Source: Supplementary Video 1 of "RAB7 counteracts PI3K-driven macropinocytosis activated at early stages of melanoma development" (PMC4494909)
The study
The authors examine vesicle trafficking in human melanoma cells, normal melanocytes, biopsies and mouse models, and ask what part is played by RAB7, a small GTPase that coordinates fusion of endosomes and autophagosomes with lysosomes.

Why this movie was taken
It follows living cultured SK-Mel-103 human melanoma cells in which RAB7 function is blocked. The supplement says they stably express dominant-negative RAB7 (T22N), but its heading says "RAB7-depleted" and the related still figure uses RAB7 shRNAs, so the exact method of blocking is slightly unsure. No drug treatment is mentioned. It is a single panel of greyscale transmitted-light images with no fluorescent marker shown; no control cells are shown alongside. Images were taken every 10 min on a Delta Vision RT microscope with a CO2- and temperature-controlled chamber; the printed clock runs from 0 to 750 min (76 frames). No scale bar is shown and the scale is not given.

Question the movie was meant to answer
How do the shape and visible internal contents of these cells behave over time when RAB7 is not functional?

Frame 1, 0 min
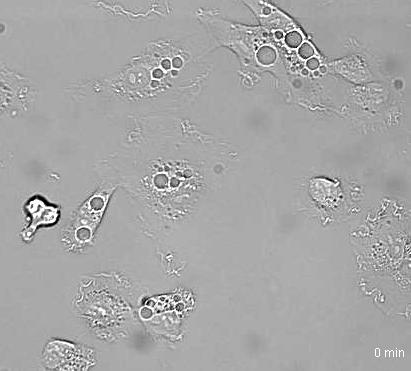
These SK-Mel-103 melanoma cells constantly take in membrane and fluid at their surface and pass them inward through endosomes. Normally RAB7, in its GTP-bound form, recruits the effectors that move late endosomes and autophagosomes and tether them to lysosomes, so cargo is degraded and the compartments shrink as water and membrane are retrieved. With RAB7 blocked, vesicles should still enter but stall before that last step; the movie asks what this does to cell contents and shape over about 12 hours.

The block already seems to be felt at time zero. Several cells carry smooth, round vacuoles clustered beside the nucleus, from small ones to some approaching nuclear size, and the slender cell holds one on each side of its nuclear region. Their even, featureless interiors suggest watery fluid rather than dense cargo. They are probably swollen endosomes or macropinosomes, since many cells also have ruffled margins, where macropinocytosis could supply fluid, but no marker confirms their identity. Other cells lack large vacuoles, so the response varies, perhaps with the degree of RAB7 inhibition. Most cells remain flat and adherent; one contracted, highly refractile cell may be detaching, dividing or dying. Without control cells, the vacuoles cannot be attributed to RAB7 loss from this frame alone.

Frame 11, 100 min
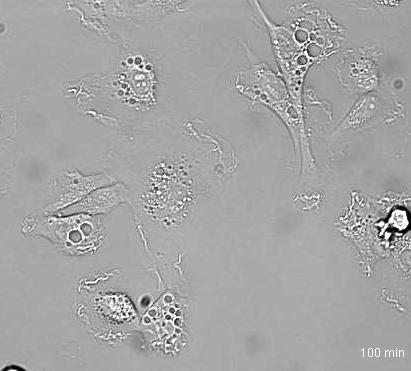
The vacuoles turn out to be dynamic rather than simply accumulating, because several of them steadily deflate. In the large central cell, the biggest vacuole loses about three-quarters of its volume over 80 minutes, leaving many small vesicles around the nucleus. One cell of the adjoining vacuolated pair loses a similar share from its largest vacuole by 90 min, and the remnant is oval by 100 min. The slender cell instead keeps two large vacuoles, which come to lie side by side without fusing, and the lower cell still holds several. The gradual, continuous decline points to ion and water efflux with membrane retrieval rather than to sudden exocytosis, and none of this strictly needs RAB7. In macrophages, macropinosomes shrink to about a fifth of their volume in 10 minutes through sodium and chloride exit (PMC9203271), so deflation here is slow, though the cell type differs and no control is shown.

The refractile cell beside the slender one was probably dividing, not dying: it rounds up, and by 30 min two flat cells, without obvious large vacuoles, are spreading there. Another cell migrates toward its neighbour, rounds up by 60 min and carries small refractile lobes from 70 min; mitosis and death remain unresolved. Most cells remain adherent and motile.

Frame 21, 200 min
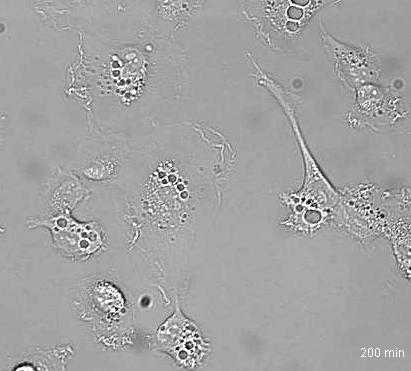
Vacuole growth now outpaces shrinkage in several cells, and it happens fastest near ruffling membrane. The cell that crawls out of the adjoining pair, trailing a long tail, carries small vesicles between its nucleus and its ruffled front at 150 min. By 180 min it has fewer, larger vacuoles, and by 200 min one approaches nuclear size. Falling number with rising size suggests fusion between vacuoles, probably fed by macropinocytosis, though swelling by water influx could contribute. Early endosomes can fuse through RAB5-dependent machinery, so this would not require RAB7.

The large central cell also regains medium-sized vacuoles along one side of its nucleus, so its earlier shrinkage was temporary. The pair's other cell holds a pack of large vacuoles pressed together; between 130 and 140 min one of them roughly doubles in volume while a small neighbour disappears, which favours merging after a period of contact. This cell then moves toward the edge of the field. Meanwhile, the slender cell's two large vacuoles shrink gradually and several smaller ones appear beside them, so efflux explains the loss at least as well as fission.

Vacuolated cells still polarize and migrate, so vacuolation has not yet disabled their motility. The cell that rounded up at 60 min, now lobed and refractile, slides over its neighbours to the edge of view and may be dying.

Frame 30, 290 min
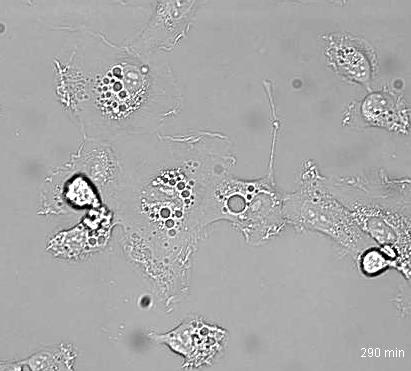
Vacuole load is now rising in the large flat cells, and the evidence for a macropinocytic supply is stronger. In the central cell, a large vacuole appears at the nuclear pole opposite the existing group by 210 min, and more join it until vacuoles flank the nucleus on both sides. By 290 min, fine vesicle-like texture fills its lower lamella where ruffles folded at 280 min, with small vacuoles lying between there and the nucleus. The upper cell's vacuoles also enlarge, with small vesicles behind its ruffled edge. Entry and early fusion thus seem to continue while clearance lags, as expected if RAB7 is blocked.

The migrating cell's very large vacuole gains roughly two-thirds in volume as the small ones beside it thin out and its tail narrows, so it still moves while its load grows.

A lower-left cell without large vacuoles abruptly rounds by 230 min, blebs into lobes by 260 min, and ends up detached on its neighbour. Death, failed mitosis and strong cortical contraction would all look like this, so its fate is open. Large vacuoles are evidently not required for such collapse.

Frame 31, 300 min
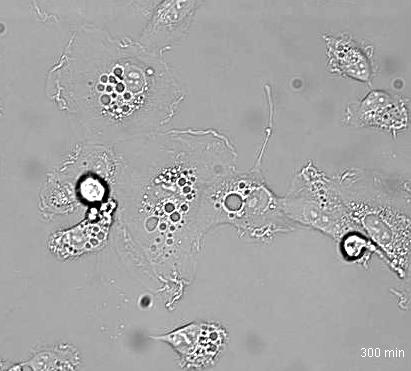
The central cell converts recent uptake into larger vacuoles within a single 10-minute step. The fine vesicular texture that filled its lower lamella at 290 min has largely cleared by 300 min. A trail of discrete small and medium vacuoles now runs from there toward the nucleus, and a large, pale, teardrop-shaped vacuole has appeared beside the existing group. This order fits new macropinosomes moving inward and fusing, although individual fusions are too fast to see at this interval and some of the texture may have been folded ruffles. The pale vacuole's slack outline suggests membrane not yet stretched taut by fluid, as might follow a recent fusion. Fresh ruffles already fold at the lamella's tip, so supply continues.

The upper cell similarly loses the texture behind its left margin as the edge spreads, and some of its vacuoles enlarge. To the right of the migrating cell, a neighbour without large vacuoles gains a row of small ones behind its ruffled protrusion. The migrating cell's giant vacuole barely changes, so growth is not uniform.

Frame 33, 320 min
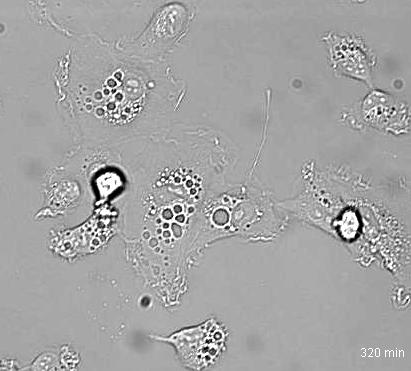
The upper cell now shows the clearest sequence from surface folding to new vacuoles. Its left margin throws up a long looping ruffle at 310 min, with one pale vesicle behind it. By 320 min a scatter of small vacuoles, absent there before, lies between that margin and the cluster beside the nucleus. This timing favours macropinocytosis as the source, although a few vacuoles may have spread outward from the cluster.

In the central cell, the slack, pale vacuole is no longer distinguishable at 310 min, when a round one sits close to its place; it probably filled or relaxed into a sphere. A larger oval vacuole appears in the group by 320 min, perhaps from fusion, while two pale vacuoles lie on the side facing the ruffling lamella. Packed neighbours flatten against one another yet mostly stay separate, so docking still outpaces visible merging.

The migrating cell's giant vacuole persists while its far edge spreads, so protrusion tolerates this load.

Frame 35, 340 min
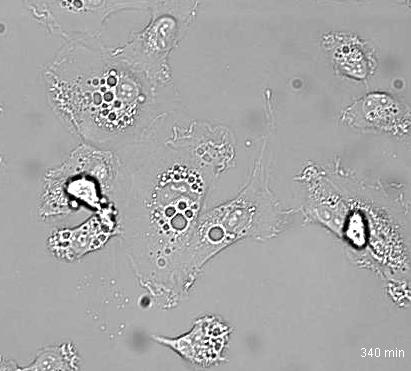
The central cell now gives the strongest sign yet that its vacuoles fuse. In the group facing its lower lamella, the packed medium-sized vacuoles and the oval one rearrange by 330 min. By 340 min fewer remain, and one is clearly larger than any before, its outline slightly angular where neighbours press on it. Fewer but larger vacuoles favours merging over swelling alone, although the joining itself falls between frames. Docked vacuoles can therefore merge after a delay, perhaps through early endosomal fusion machinery that does not need RAB7. The smaller vacuoles across the nucleus remain separate.

Supply also opens at a second site: a long ruffle arches over the cell's upper lamella at 330 min, and by 340 min a patch of pale vesicles lies behind it, probably new macropinosomes. The upper cell likewise gains fine vesicles behind its left margin.

The migrating cell spreads a lamella along its former thin tail while keeping its giant vacuole, so it can still redirect protrusion.

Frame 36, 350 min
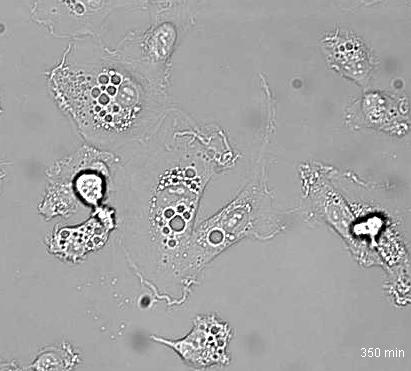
The central cell's second supply site now seems to deliver. The patch of pale vesicles under its upper lamella largely clears, and a new medium-sized vacuole sits at the nearest edge of the small-vacuole group across the nucleus. Inward movement and fusion of new macropinosomes would explain this, though swelling of a vacuole already there is possible. Below, the pale vacuoles are no longer out in the lamella, and a darker one now lies closer to the main group, consistent with inward transport. The largest vacuole stays about the same size, while long ruffles fold again at both lamellae, so uptake continues.

The upper cell packs more medium-sized vacuoles beside its nucleus, with small ones still scattered behind its ruffled left margin.

Both refractile bodies change shape within 10 minutes: the left one rounds up, while the right one becomes lobed on a stalk. This suggests cortical contraction or blebbing, so the left cell may not yet have been dead when it collapsed earlier.

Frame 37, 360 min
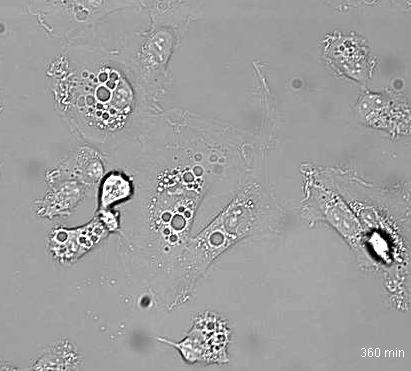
The central cell converts a ruffle into vacuoles even more directly here. The long folded ruffle on its upper lamella is gone by 360 min, and several round, pale vacuoles lie between that site and the nucleus, with a new medium-sized one against the small-vacuole group. These are probably fresh macropinosomes at successive stages of inward transport. The lower ruffle also subsides, but leaves few obvious new vacuoles, so not every fold seems to yield lasting uptake. The largest vacuole holds its size.

In the upper cell, several packed medium-sized vacuoles give way to one clearly larger vacuole beside the nucleus, with fewer neighbours around it. As in the central cell, this favours fusion of docked vacuoles, now within 10 minutes. The left margin still ruffles.

Both refractile cells shift and change shape: the left becomes a teardrop tethered to its vacuolated neighbour, and the right loses its lobes and elongates. Each move uncovers a nucleus below, showing that intact-looking cells lie underneath. Whether the refractile cells are alive remains unresolved.

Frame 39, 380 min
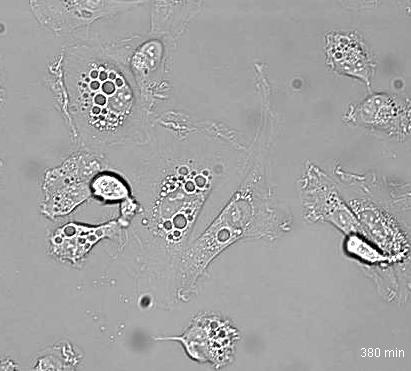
The upper cell repeats, in 20 minutes, the uptake-to-vacuole sequence seen earlier in the central cell. Its left margin ruffles at 360 min, fine vesicular texture packs the lamella behind it at 370 min, and by 380 min that texture has cleared while more medium-sized vacuoles crowd beside the nucleus. Recurrence in a second cell strengthens the case for macropinosomes moving inward and fusing, though each fusion is still unseen. Two large vacuoles now lie side by side without merging, so delivery again outpaces fusion among the bigger compartments.

The largest vacuoles meanwhile deflate. The migrating cell's giant vacuole has lost about two-thirds of its peak volume of 290 min, and the central cell's largest loses about a quarter of its volume in these 20 minutes, even as long ruffles fold along its upper lamella and another pale vacuole joins the nearby group. Gain by fusion and slow loss by fluid efflux therefore run together within single cells, and the loss evidently does not need full RAB7 function.

The left refractile cell swings on its tether, and the right one slides off its neighbours, elongated. Both remain attached, but this motion could be active or passive.

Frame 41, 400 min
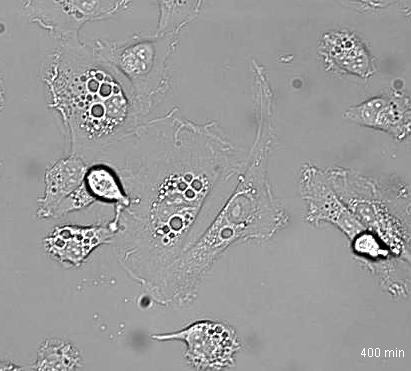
The upper cell again fuses its vacuoles into fewer, larger ones while fresh supply arrives. At 390 min medium-sized vacuoles pack tightly beside its nucleus. By 400 min three clearly large vacuoles dominate the group with fewer medium neighbours, again favouring merging of docked compartments over swelling alone, though swelling may add to it. A trail of small vacuoles now runs from the ruffled left margin to the cluster, so macropinocytosis probably replenishes what fusion consumes.

In the central cell, the medium-sized vacuoles stay pressed together and long ruffles fold again along the upper lamella, but the largest vacuole keeps deflating and has lost nearly half its 340-min volume. The migrating cell's giant vacuole shrinks likewise. Neither gains any visible neighbour that would suggest splitting, so loss of fluid is the likelier route. The vacuolated state thus looks like a balance between continued supply and slow deflation rather than a complete standstill.

The right refractile cell extends a thick process across its neighbour by 390 min and withdraws it by 400 min, becoming compact with small lobes. Such rapid reversal suggests active contraction or blebbing rather than passive drift, so this cell is probably not yet inert, though it could still be dying.

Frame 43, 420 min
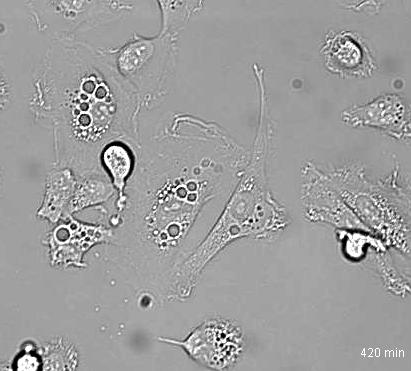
The slender cell, whose vacuoles earlier touched for a long time without merging, now fuses two of them. Two similar vacuoles lie beside each other at 410 min, and by 420 min a single one occupies their place with about the volume of the two combined. This is the movie's clearest case for fusion between vacuoles, though the joining still falls between frames. Such merging would package stalled fluid into fewer compartments without degrading it.

Supply continues. In the central cell, one pale vesicle lies behind the upper ruffles at 410 min, and a short string of them trails toward the nucleus by 420 min, while the docked group of four becomes three. The migrating cell gains several small vacuoles behind its ruffled side protrusion, while its giant vacuole stays separate and is now much reduced.

At upper right, a vacuolated cell draws its body into a refractile mound by 420 min, leaving a ruffled skirt still attached. This may be mitotic rounding or contraction; its fate is open.

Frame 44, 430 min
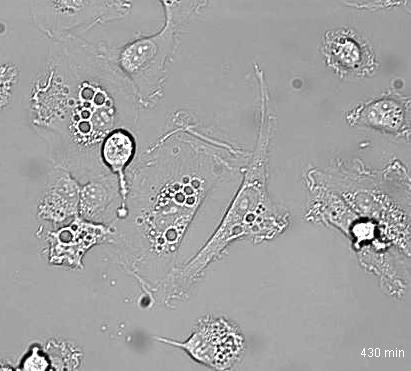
The central cell delivers its latest macropinosomes to the docked group. The string of pale vesicles behind the upper ruffles at 420 min is gone from the lamella, and the group of three beside the nucleus now has about three more medium-sized vacuoles along the side facing those ruffles. Gain of members without obvious loss suggests that arrival and docking outpace fusion here, and long folds along the lamella's edge keep uptake going.

The migrating cell replaces its old vacuole with new ones. A medium one, about as wide as what remains of the giant, now sits among the small ones behind the ruffled side protrusion; fusion or swelling could explain it. The giant, paler and slightly oval, has shrunk to about half its diameter of 290 min, so most of its fluid has left without any visible merger with the newcomers.

The upper cell fills its left lamella with fine vesicular texture beneath ruffles, the stage that preceded vacuole growth earlier.

The right refractile cell pulls its hooked body into a compact mass over its neighbour, supporting active contraction. The upper-right mounded cell keeps its spread skirt and has not rounded further, so mitotic entry looks less likely.

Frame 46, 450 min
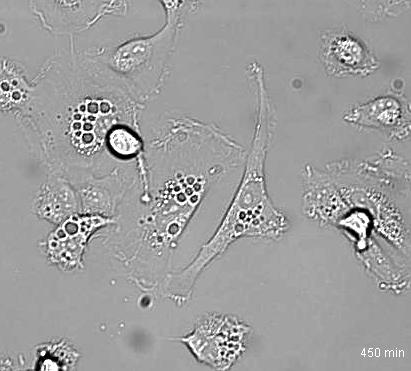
The upper cell completes another uptake cycle. The fine texture and ruffles in its left lamella largely clear by 440 min as more small vacuoles line the outer side of its perinuclear group. By 450 min about ten small to large vacuoles form a crescent around the nucleus, flattened where they press together. Its largest vacuoles do not grow, and one shrinks slightly, so delivery and docking again outpace fusion, and the now smoother, spread margin suggests ruffling comes in bursts.

The migrating cell builds a compact cluster of small and medium vacuoles beside its nucleus while the ruffles on its side protrusion subside, consistent with macropinosomes moving inward; its former giant is now no bigger than the newcomers. The slender cell gains medium-sized vacuoles beside its largest one, which persists. Individual vacuoles thus do lose fluid, but slowly enough that fresh supply keeps the load up, as a late RAB7 block could allow but without controls cannot prove.

The left refractile cell shifts together with the bulbed tip of its stalk, so that tip is not a fixed anchor; active movement and passive transport both remain possible.

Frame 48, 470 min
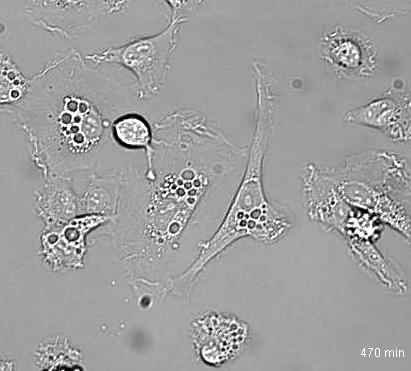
Vacuole fusion catches up with delivery in several cells at once. The migrating cell's compact cluster of small vacuoles becomes about four clearly larger ones by 470 min, and the upper cell's crescent loses members while a larger vacuole appears along its outer side. In the slender cell, a second large vacuole forms beside the persistent largest one, which itself swells a little. Fewer, larger compartments favour merging, with swelling as a possible contributor. The central cell gains a large, pale vacuole on the ruffle-facing side of its docked group between 460 and 470 min, probably from newly delivered macropinosomes.

The right refractile cell stays smooth and compact at 460 min, then breaks into a knobbly mass of small lobes by 470 min. Such widespread blebbing makes apoptosis-like death likely, so its earlier contractions may have been a prelude. RAB7 loss cannot be assigned as the cause. The left refractile cell slides off the upper cell's nucleus, which looks intact, and stays smooth, so the two rounded cells are not in the same state.

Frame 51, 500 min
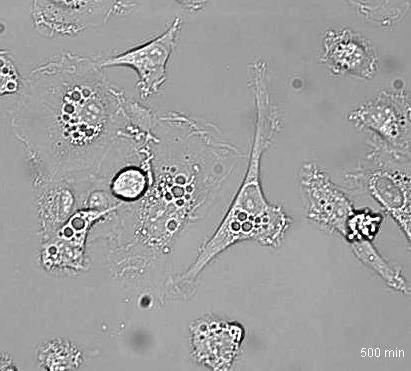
The left refractile cell remodels actively. Still smooth on its stalk at 480 min, it shifts toward the central cell and becomes knobbly by 490 min, leaving a beaded process tipped with ruffle-like folds near its old site, then is smooth and round again at 500 min. Such reversal suggests a contractile cortex that can still retract blebs, though survival is unproven. The right refractile cell instead stays knobbly throughout, keeping apoptosis-like death likely.

The lower cell, which withdrew its long tail by 460 min, now carries a smooth, refractile bulge that moves along its margin from one side to the other between 470 and 500 min. A wave of cortical detachment and contraction could drive this, with the cell still attached and vacuolated.

In the upper cell, fine texture at its left margin at 480 min precedes many small vacuoles along the lower end of its crescent, where a large vacuole is no longer distinct. Macropinosome delivery probably combines with fission or efflux there. The central cell again passes pale vesicles from its upper lamella to the docked group. The migrating cell keeps three large vacuoles, with smaller ones lined up toward its ruffled protrusion.

The upper-right cell has not divided, and its mound lowers only slightly inside its spread skirt, favouring sustained contraction over mitosis.

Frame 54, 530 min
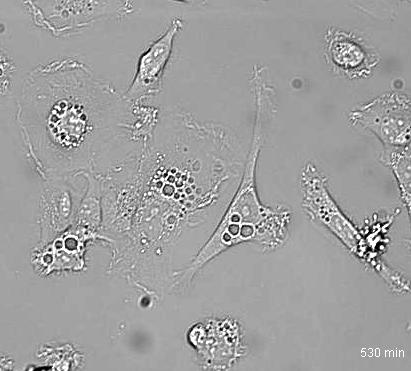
The left refractile cell resolves the uncertainty about its fate: it is alive. Round at 500 min, it pulls into a flat polygon by 510 min and spreads between its neighbours by 520 min, with small vesicles in a thin body. Readhesion this quick needs working actin and adhesions. Prolonged reversible contraction, or mitotic arrest without division, could explain the rounding.

The right refractile cell instead unfolds into radiating, beaded projections by 530 min. This resembles apoptotic fragmentation, but the left cell's recovery urges caution. The lower cell's bulge keeps circulating in the same direction, passing over the far margin at 510 min and reaching the opposite side by 530 min, so its cortex stays contractile.

The migrating cell turns its row of smaller vacuoles into a fourth large one, pressed against the other three, which favours fusion. The upper cell's crescent closes into a ring as vacuoles appear on the nucleus's far side, by transport or new delivery. The central cell gains many small and medium vacuoles around the largest of its ruffle-facing group, which is not visibly fed, while the old large vacuole across the nucleus shrinks and fades. Delivery again outpaces merging while ruffling continues.

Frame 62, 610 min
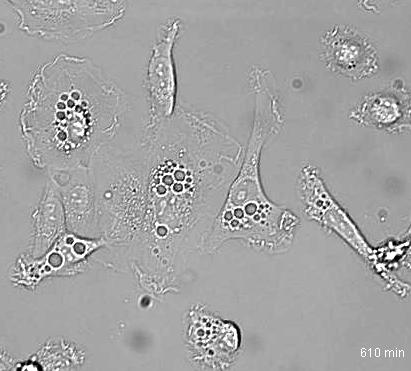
The upper cell runs its largest uptake cycle so far. Its ring of vacuoles loosens around the nucleus by 560 min, and pale vesicles gather in the upper lamella from 570 min and pack it densely by 600 min. By 610 min they have largely cleared, and a group of larger vacuoles extends from the nucleus into that area. Inward transport with rapid fusion of macropinosomes fits best, though swelling may contribute.

The central cell's many small vacuoles become about five large packed ones. A column of small vacuoles rises from its lower ruffles at 590 min, and a vacuole below the nucleus appears at 600 min and swells by 610 min, away from the main group. The migrating cell retracts its lower tail while keeping several large vacuoles, and the slender cell elongates toward a ruffled front, so both still move under heavy load.

The right refractile cell sheds round bodies from 540 min and collapses into a dense remnant, strengthening the case for apoptosis-like death. The recovered left cell stays flat, without a cluster of large vacuoles.

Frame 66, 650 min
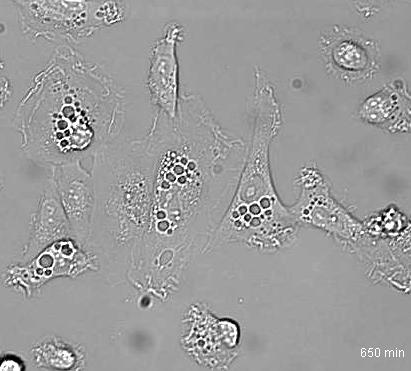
The migrating cell fills more of its cytoplasm with vacuoles while making contact with its right-hand neighbour. Small vacuoles on the ruffle side enlarge and pack against the older large ones, as expected if incoming macropinosomes swell or fuse. The two cells' margins meet by 630 min and stay joined, and the neighbour broadens from a thin spindle into a flatter cell, so heavy vacuolation does not prevent spreading or contact.

In the central cell, pale vesicles in the lower lamella gather by 640 min, and one large, pale, oval compartment occupies that area at 650 min. Its slack outline recalls the vacuole at 300 min and suggests recent merging. The lone vacuole below the nucleus gains a partner by 630 min. The upper cell consolidates its group around fewer, larger vacuoles as its margin ruffles.

The lower cell keeps its cluster of small and medium vacuoles beside a refractile bulge that has stopped circulating. The upper-right cell runs the other way: the medium vacuoles it carried until about 500 min are no longer visible by 650 min, when a smooth mound stands in a broad, thin skirt. They may have emptied with little new supply, although the thick mound could hide some, so the block does not guarantee a lasting vacuole load in every cell.

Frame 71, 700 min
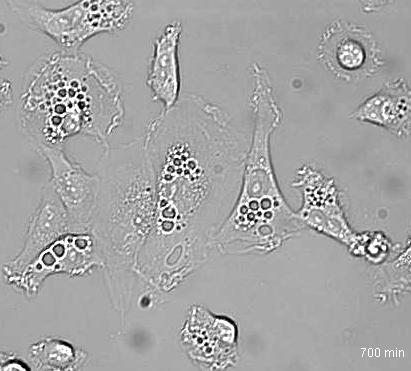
The central cell takes up fluid in gulps and passes it on quickly. The slack oval compartment in its lower lamella is gone by 660 min, when small pale vesicles lie there under fresh ruffles and the lower vacuole below the nucleus has more than doubled in volume. The gain is close to what the oval would have held as a simple ellipsoid, which favours delivery by fusion, though the depth of the oval is unknown. That vacuole then loses about a third of its new volume by 690 min, so deflation resumes as soon as feeding stops. By 680 min a third vacuole lines up there, and by 700 min another pale oval occupies the lamella. The migrating cell forms a similar oval behind its ruffled margin, so these are probably large, fresh macropinosomes.

The upper cell consolidates into several large vacuoles by 690 min as its upper margin folds. By 700 min a crowd of small and medium ones covers that side, so supply again outruns merging. The right-hand neighbour now collects a cluster of small vacuoles behind its ruffles, while the slender cell lines up three large ones.

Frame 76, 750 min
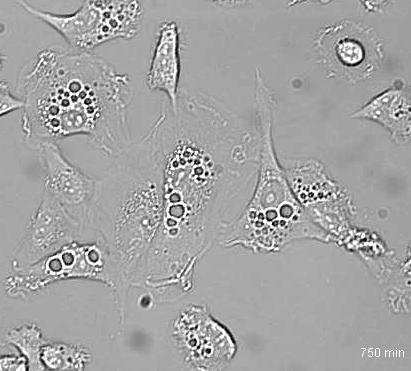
The central cell delivers its latest gulp of fluid. By 710 min only a small pale vesicle remains where the oval lay in the lower lamella, and the lowest vacuole below the nucleus has about doubled in volume, repeating the earlier order and strengthening the case for delivery by fusion, perhaps partial. Two pale vesicles lie near each other in the lamella at 730 and 740 min and have left that spot by 750 min, while small vacuoles join the chain's lower end one after another. Arrival of lamellar vesicles is likely, although the first of these joined while the pair was still outside. The fed vacuole stops growing by 730 min and then begins to shrink.

The upper cell offers a possible fusion intermediate: two neighbouring vacuoles look joined as a dumbbell at 720 min, and one large round vacuole occupies the area by 730 min. The migrating cell merges or swells its medium vacuoles into two dominant ones by 750 min, with new small ones toward the ruffles.

After 12.5 hours, uptake, docking, probable fusion and slow deflation still run in adherent, spreading cells, and large vacuoles persist because new ones replace those that shrink. This fits impaired late clearance with entry intact, so vacuolation alone is not promptly lethal; attributing it to RAB7 still requires controls.

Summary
Melanoma cells take in fluid and membrane at ruffled margins and pass them through endosomes to lysosomes, a late step that needs RAB7. With RAB7 blocked, many of these cells hold large, smooth, probably fluid-filled vacuoles beside the nucleus from 0 min, but these turn over rather than simply accumulate. The central cell's vacuoles shrink by 100 min and return by 200 min. From about 290 min, ruffling is repeatedly followed by pale vesicles in the lamella, then by more or larger perinuclear vacuoles. This suggests macropinosomes moving inward, docking and fusing (central cell 290-340 and 650-660 min; upper cell 360-400 and 570-610 min). Falling number with rising size supports fusion, best in the slender cell at 410-420 min, where two vacuoles give way to one of about their combined volume, although the joining falls between frames. Between such gains, the tracked large vacuoles deflate steadily, halving in volume in about 40-90 min. Meanwhile, loaded cells migrate, spread and form contacts. One rounded cell spreads again by 520 min, while another fragments at 530-610 min. Large vacuoles persist at 750 min.

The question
The movie answers this partly. It shows clearly that, under RAB7 block, many cells keep prominent, changing vacuoles for 12.5 hours (0, 320, 400, 500 and 750 min) while most remain adherent, ruffled and able to change shape. The vacuolated state is a balance of supply and slow loss: the migrating cell's giant vacuole of 290 min loses over 90% of its volume by 460 min, while new small vacuoles build three large ones by 500 min and two dominant ones by 750 min. Vacuolation is therefore neither irreversible for a single vacuole, nor promptly lethal, nor immobilizing. The movie cannot show that RAB7 loss causes the vacuoles, because it has no control cells. Nor, without markers, can it identify the vacuoles or measure degradation.

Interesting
First, the left cell rounds and blebs at 230-260 min, then spreads again by 520 min. The recovery is clear, but its cause is not: reversible contraction or mitotic arrest with slippage are possible. Histone and caspase reporters with longer tracking, with and without ROCK inhibition, could separate these.

Second, vacuoles deflate without RAB7 function, but slowly: macrophage macropinosomes fall to about a fifth of their volume in 10 minutes (PMC9203271). The deflation is clear; whether RAB7 loss slows it is a guess, since cell type and vacuole size differ. Following single dextran-filled vacuoles in control, RAB7-blocked and rescued cells, with sodium or chloride replaced, would test it. RAB5, EEA1 and LAMP1 markers would show which stage deflates and which fuses.

Third, cells differ strongly: at 750 min the recovered cell holds only fine vesicles beside the heavily vacuolated central cell, and the upper-right cell no longer shows its earlier medium vacuoles. The difference is clear, though a thick mound may hide some in the latter; unequal RAB7 inhibition, uptake or efflux might explain it. Comparing RAB7 activity, dextran uptake and vacuole load cell by cell, alongside controls and RAB7 rescue, would distinguish them.

